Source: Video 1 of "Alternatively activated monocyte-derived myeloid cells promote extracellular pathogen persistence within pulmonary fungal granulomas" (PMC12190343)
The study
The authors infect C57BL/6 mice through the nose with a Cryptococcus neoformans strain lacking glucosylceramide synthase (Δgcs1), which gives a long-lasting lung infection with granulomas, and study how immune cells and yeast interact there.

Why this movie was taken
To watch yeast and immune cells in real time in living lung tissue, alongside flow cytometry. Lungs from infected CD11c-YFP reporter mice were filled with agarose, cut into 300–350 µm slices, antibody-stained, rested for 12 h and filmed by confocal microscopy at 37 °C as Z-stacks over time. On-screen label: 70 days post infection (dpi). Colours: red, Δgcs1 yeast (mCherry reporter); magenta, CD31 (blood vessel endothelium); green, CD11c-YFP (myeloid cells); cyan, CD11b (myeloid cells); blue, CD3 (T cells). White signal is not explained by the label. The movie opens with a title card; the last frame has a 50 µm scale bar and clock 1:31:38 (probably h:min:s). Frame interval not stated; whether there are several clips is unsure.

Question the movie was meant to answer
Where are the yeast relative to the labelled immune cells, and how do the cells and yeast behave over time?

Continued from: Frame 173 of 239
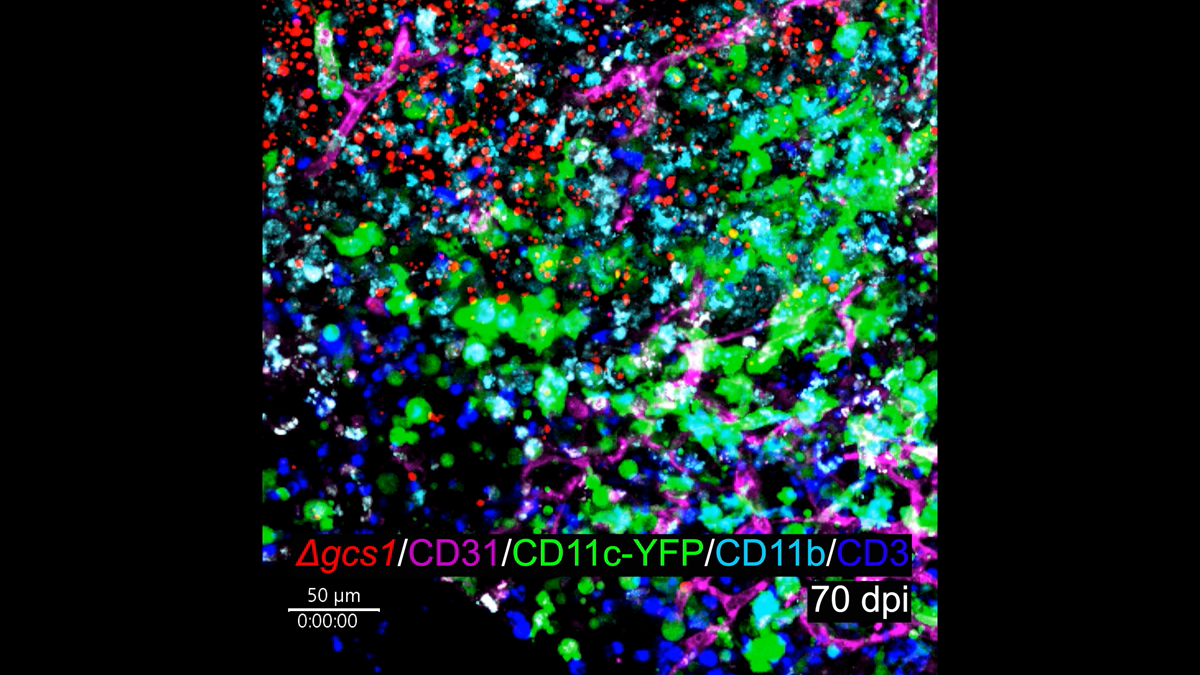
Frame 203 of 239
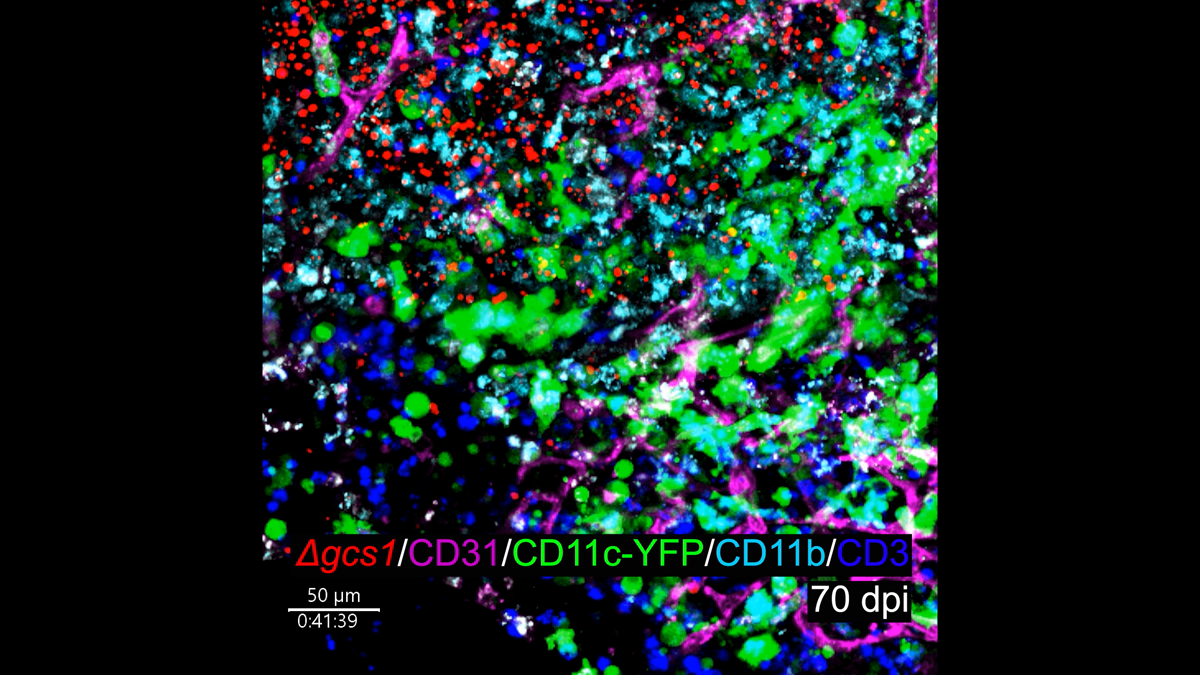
The granuloma boundary works as a stable phagocyte barrier with a mobile outer fringe. Over 42 minutes the core yeast stay in place, and several mCherry spots overlapping the CD11c belt remain with their host signal. That strengthens the case for uptake or firm attachment over chance crossing, though depth overlap is still possible. The large CD11c patch reshapes its margin but stays put, as expected of settled macrophages.

Outside the belt, CD3 cells reshuffle and CD11c cells at the free edge change shape and shift along it. A small yeast group stays beside a rounded CD11c cell throughout, without visible engulfment. Two lone yeast, however, each shift about 20 µm while the CD31 vessels hold still: one toward those vessels, the other away from the belt, fading from view after about 0:37. Yeast cannot crawl, and the two take different directions, so unlabelled phagocytes may carry them, or passing cells may push them.

CD11b signal over two rounded CD11c cells shifts or fades, so some apparent double-positive cells may be stacked neighbours. No budding or killing is resolved.

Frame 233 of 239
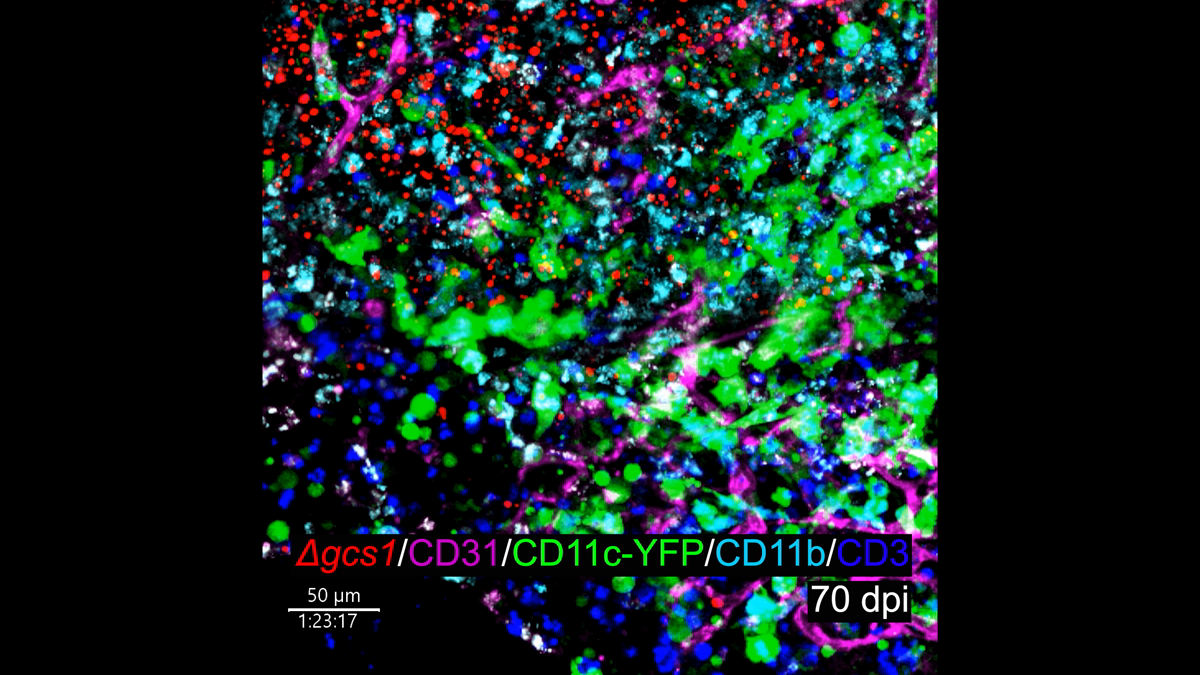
The CD11c phagocytes of the belt are remodelling their contacts while the yeast they border stay put. One end of the large CD11c patch and a neighbouring elongated cell extend toward each other across a gap of nearly 20 µm, touch briefly at about 1:05, draw apart, and by about 1:15 meet again and stay joined. Such touch-and-release fits two probing cells. It could tighten the barrier, but signals that merge do not prove cell fusion, nor a sealed wall. Inside the core, a thin CD11c process appears among the yeast at about 1:00 and persists, its tip near a yeast. A dendritic cell or macrophage is probably probing there, or moving in from another depth, so the core is still open to living phagocytes.

Core yeast and those overlapping the belt largely hold position, and the small group beside the rounded CD11c cell is still not engulfed. The lone yeast that shifted toward the vessels now barely moves. Outside, CD3 cells keep rearranging, and a multi-labelled body of unknown identity travels through them, probably a crawling cell. No budding or killing is resolved.

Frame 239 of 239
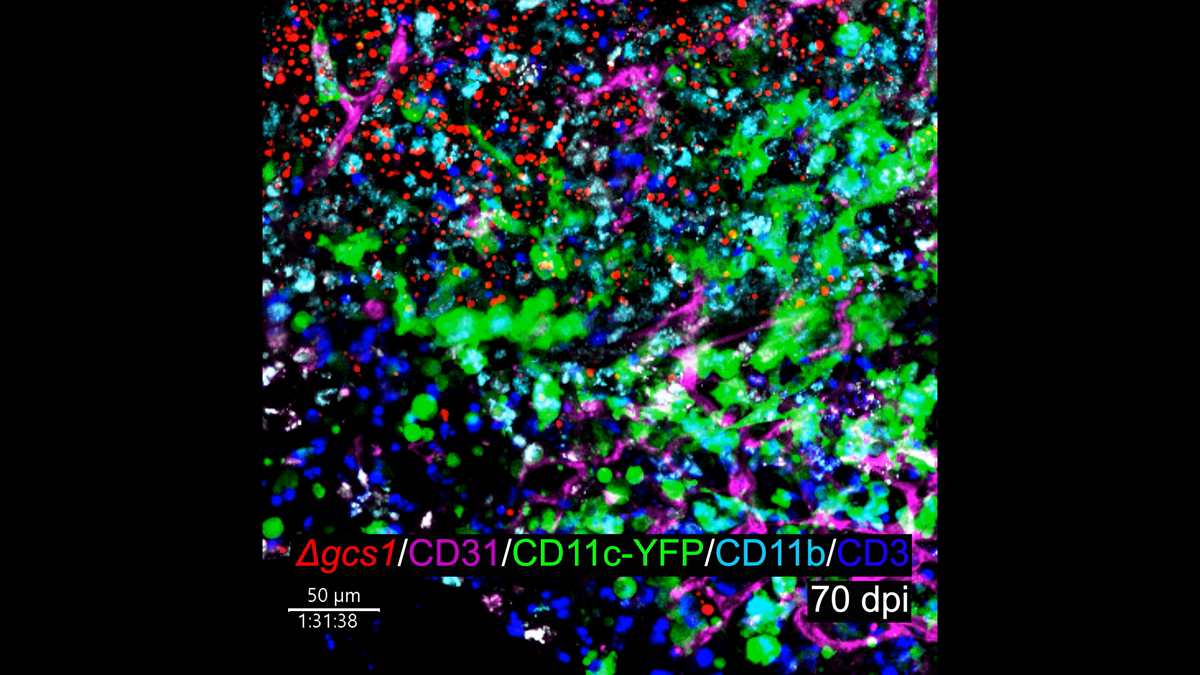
The granuloma ends the clip with its containment intact: over the last eight minutes the core yeast, the yeast overlapping the CD11c belt and the small group beside the rounded CD11c cell all stay put. The contact between the large CD11c patch and its neighbour also persists, so it is more than a momentary touch. The CD11c process among the core yeast remains, without resolved engulfment.

Movement is still concentrated outside the belt. CD3 cells rearrange, and the multi-labelled body advances another 15–20 µm, away from the belt, changing shape as it goes. About 2 µm/min with reshaping fits a crawling cell, perhaps a phagocyte loaded with stained debris, though adhering cells could look alike.

At 70 days, then, most yeast lie outside CD11c cells, in a CD11b-rich core bordered by settled phagocytes, with T cells mostly at the rim. This supports containment, but 92 minutes without resolved budding or killing cannot show that the yeast are dormant.

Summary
Mouse lung holds Δgcs1 yeast within a phagocyte response whose frame stays fixed while some of its cells move. At 40 days (0 to about 1:32), mCherry yeast form large clusters along open alveoli with CD31 capillaries, and a loose infiltrate of CX3CR1-GFP, CD11b and CD3 cells packs beside a large lumen. GFP and CD3 cells keep company at the lumen's rim from about 0:17 to the end, rearranging as they do, while yeast clusters stay put. One CD11b cell works over a yeast cluster, then crawls nearly 40 µm away by 0:35.

At 70 days, in different tissue, a zoned granuloma holds mostly separate yeast in a CD11b-rich core with sparse vessels, bordered by CD11c-YFP cells, with CD3 cells mainly outside. Over 92 minutes the zones persist and most core yeast shift only a few micrometres. At the free margin, stray yeast move: one travels about 90 µm between about 0:43 and 1:10. In the enlarged view, CD11c cells reshape: a process appears in the core at about 1:00, and two cells touch at about 1:05, part, and join by 1:15. Settled phagocytes probably contain the fungus, with T cells supporting them from the rim.

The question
The movie answers this partly. Location at tissue scale is clear: at 40 days most large yeast clusters lie beside the infiltrate (frames 37–116), whereas at 70 days most yeast lie outside CD11c outlines, among CD11b signal, with few T cells nearby (frames 117–172; closest in 173–239). Behaviour is also clear at that scale: clustered and core yeast stay put, a few yeast outside the belt shift by tens of micrometres, and CX3CR1, CD11c and CD3 cells move or reshape unevenly. How many yeast are inside cells is unresolved. Persistent overlap with CD11c cells (173–239) suggests uptake, but stacking in depth and unlabelled hosts remain possible; a companion movie of the study marks a few CD11b cells that keep yeast within their outline and calls such events rare. No budding or killing is resolved, so dormancy is untested.

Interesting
1. Yeast form tight clusters at 40 days but lie mostly apart in the 70-day core. Host-cell death could release them, or capsule could space them. The contrast is clear, but its cause is uncertain and these are different tissues. Stain capsule, a pan-macrophage marker and a death dye across several time points and mice.

2. CD3 cells gather in dense patches beside CD31 vessels outside the core, with CD11c cells nearby. These could be tertiary lymphoid tissue sustaining local T-cell help, or simple cuffs of arriving cells. The patches are clear; their identity is a guess. Stain B cells, PNAd and CXCL13, then deplete CD4 cells and measure fungal burden and granuloma structure.

3. Yeast outside the belt move while vessels and nearby small bodies hold still: two shift about 20 µm, and one covers about 90 µm in 27 minutes, passing a CD11c cell without uptake. Unlabelled phagocytes may carry them, a possible route of escape, or the cut edge may loosen them. The movement is clear; the carrier is a guess. Label all leukocyte membranes, track yeast in three dimensions, and block actin.

